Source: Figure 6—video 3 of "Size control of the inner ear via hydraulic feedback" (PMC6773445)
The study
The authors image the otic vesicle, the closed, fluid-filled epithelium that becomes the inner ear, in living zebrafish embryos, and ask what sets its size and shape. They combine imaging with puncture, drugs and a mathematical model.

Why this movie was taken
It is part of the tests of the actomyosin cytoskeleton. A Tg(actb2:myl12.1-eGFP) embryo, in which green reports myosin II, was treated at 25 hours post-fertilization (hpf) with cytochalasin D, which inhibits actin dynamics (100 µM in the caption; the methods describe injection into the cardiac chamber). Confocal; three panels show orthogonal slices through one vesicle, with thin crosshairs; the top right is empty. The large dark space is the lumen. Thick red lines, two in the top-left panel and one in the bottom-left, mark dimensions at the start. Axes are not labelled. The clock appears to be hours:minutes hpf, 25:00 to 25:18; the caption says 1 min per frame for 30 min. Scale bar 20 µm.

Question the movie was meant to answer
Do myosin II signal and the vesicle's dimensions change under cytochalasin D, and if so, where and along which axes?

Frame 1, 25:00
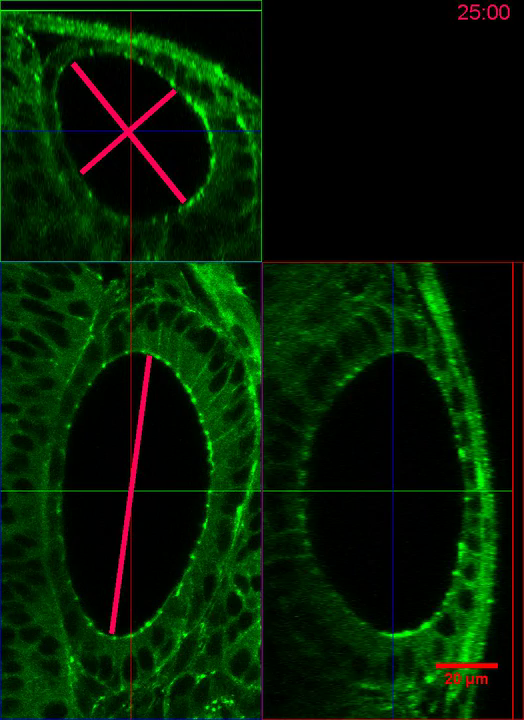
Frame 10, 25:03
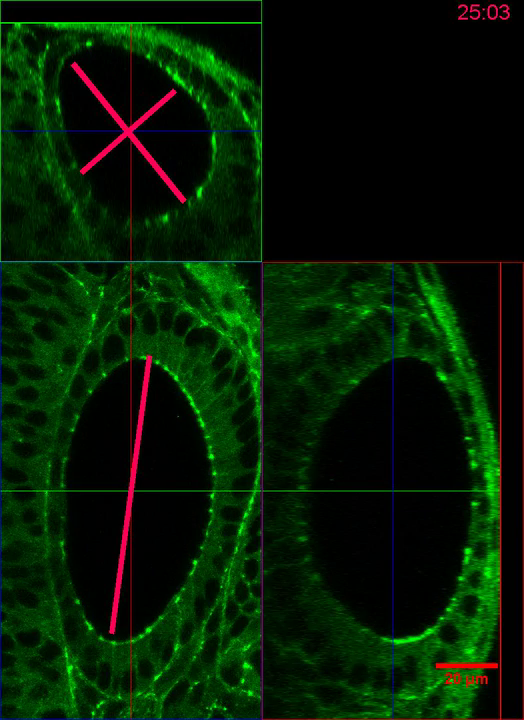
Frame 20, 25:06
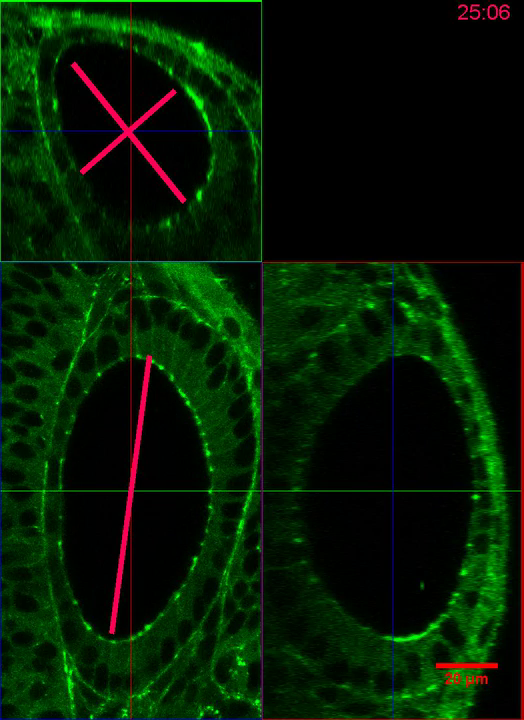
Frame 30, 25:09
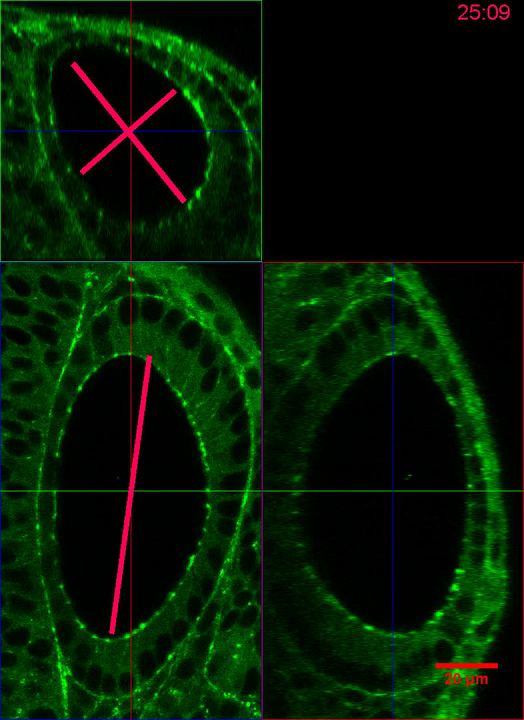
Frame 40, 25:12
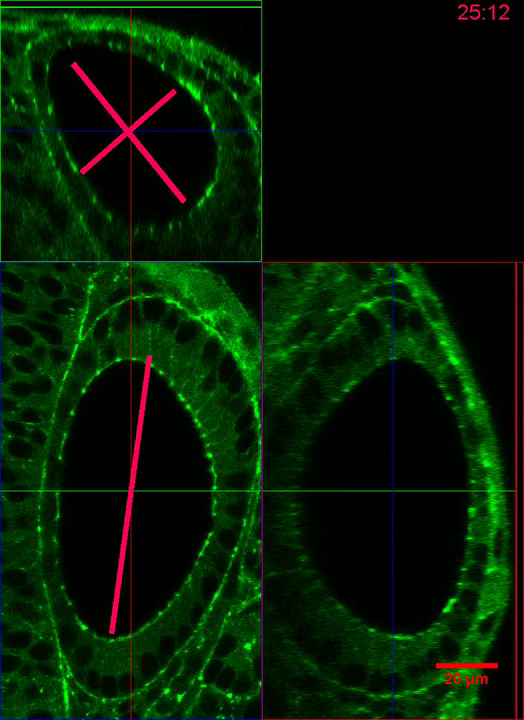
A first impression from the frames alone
The lumen expands strongly along one direction while the anteroposterior axis holds or shortens slightly. Seen: the dorsoventral reading rises from about 57 to 84 µm and the transverse section grows by about half. Mediolateral width rises modestly and anteroposterior length slips from about 91 to 87 µm. Known: lumen pressure pushes equally on all walls, so unequal yielding must come from the wall or its surroundings. Inference: actomyosin may restrain the vesicle differently by direction, or thin flanks beside thick ends may yield unevenly under a uniform loss of tension. The slight anteroposterior shortening suggests the vesicle becomes rounder as well as larger.

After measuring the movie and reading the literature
Drugged ear vesicle lengthens mainly along one axis
In one zebrafish embryo given an actin-blocking drug, the fluid space of the ear vesicle appears to lengthen by a quarter to a half along its steep, roughly top-to-bottom axis while its head-to-tail length slips a few percent; the source paper already states and plots this, and the last and largest step may be partly an imaging effect.

What cannot be tested comes first: no vehicle movie, raw stack or tension measurement is available, so drug causation and mechanism stay open. Everything measured here is one embryo and seven stacks.

In that embryo the ear lumen enlarges unevenly. The tilted long axis of the transverse section rises from 56 to 69 µm by 25:15 and to 84 µm at 25:18; its short axis rises from 40 to 44 µm; the anteroposterior axis falls from 87.5 to about 82 µm. The first reader's observation stands as a description of the displayed pixels.

'Rounder' needs correcting. Seen from above, the lumen becomes less elongated. In transverse section its aspect ratio climbs from 1.41 to 1.88. A free, uniformly slackened shell should round up there; a vesicle wedged between hindbrain and skin need not. That favours outside confinement over either of the reader's mechanisms, but it is inference.

The size deserves caution. The lengthening lies mainly along the optical axis and half arrives in the last of six steps. Neighbouring skin also looks steeper, tissue over the lumen did not thin, and the medial wall stayed 6.5-6.8 µm although estimated lumen surface grew by a third. The implied flux, 8-14 µm per hour depending on clock, exceeds the paper's plotted maximum of about 5. Against an artefact, dark nucleus-like spots show no depth stretch through 25:15; in the last stack they look longer in depth, but with only 7 and 6 spots the intervals are too wide. The XY slice also shortens and widens without any help from depth scaling. So the ordering is probably real and the final magnitude is unresolved.

In the younger, non-inflating vesicle of Figure 6-video 4, depth drifts up while length holds, but its panels disagree on timing: weak support.

None of this is new biology. The caption and Results state that dorsoventral diameter increases most and attribute the difference to hindbrain and skin. Figure 6M plots all three axes; by eye, dorsoventral change is largest in about 6 of 9 inflating embryos and not in three, while anteroposterior change stays near zero in all. One plotted embryo, at about 0.5, 0.18 and -0.05, may be this one. The general principle is reviewed in PMC10903447.

Verdict: observation confirmed in one embryo, mechanism undecided, result already in the source paper. What remains is a methodological caution: recheck dorsoventral strain on raw, registered stacks with a ruler outside the ear, alongside a vehicle-injected embryo.

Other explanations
1. Mostly imaging geometry (motion during a stack, tilt, a different plane at the crosshair): about 28%. For: change lies mainly along the optical axis, half of it in one step; steeper skin; overlying tissue not thinner; frame 9 stretched x1.4 in depth resembles frame 68 by eye. Against: spot ratio does not rise before 25:18, so a uniform depth stretch is not supported for the first six stacks; it does not explain in-plane AP shortening. Noise correlation is inconclusive. Tilt and section wander remain possible throughout.
2. Direction-dependent actomyosin restraint as main cause: about 6%. Untested; no tension per axis. The paper's evidence is regional patterning.
3. Thin flanks beside thick ends as sole cause: about 6%. Poles are thicker (Fig 1H; roughly 20 against 6.5 µm here, noisy), but this alone predicts a rounder transverse section, and it became more elongated; flanks did not thin measurably.
4. Normal growth: excluded for the size (Fig 1F by eye takes about five hours). Vehicle or injection effects: cannot be tested here.

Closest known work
PMC6773445 (source; passages and figures opened): same result, same movie. Nothing is left as new biology; only the caution about magnitude is not in the passages read.
PMC10903447 (review; passages opened): isotropic pressure needs mechanical anisotropy or symmetry breaking to make non-spherical lumina; same principle, cites the source for otic pressurisation, no otic shape data in the passages read.
PMC8329733 and PMC9930133 (openings only): anisotropic hepatocyte lumina enforced by apical bulkheads; different tissue and mechanism.
PMC5800858 (opening only): AP-asymmetric cell volume changes in Kupffer's vesicle; no cytochalasin inflation.

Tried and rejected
Depth scale from noise correlation: panels disagree. Depth scale from nucleus-like spots: no stretch before 25:18, last stack too few; deep nuclei are blurred and the spots are not verified as nuclei. Pole thickness too scattered; lateral wall 13.1 to 11.9 µm with wide spread, a slight thinning not used as evidence. Figure 4-video 1: no lumen segmented. Ouabain movie: apparent height in a fixed slice varies by a median 4% and 90th percentile 13% between stacks and falls 29% as the section wanders, so single-slice depth readings are unsafe there; the last step here (+23% in height) exceeds that jitter. Searches found no independent repeat.

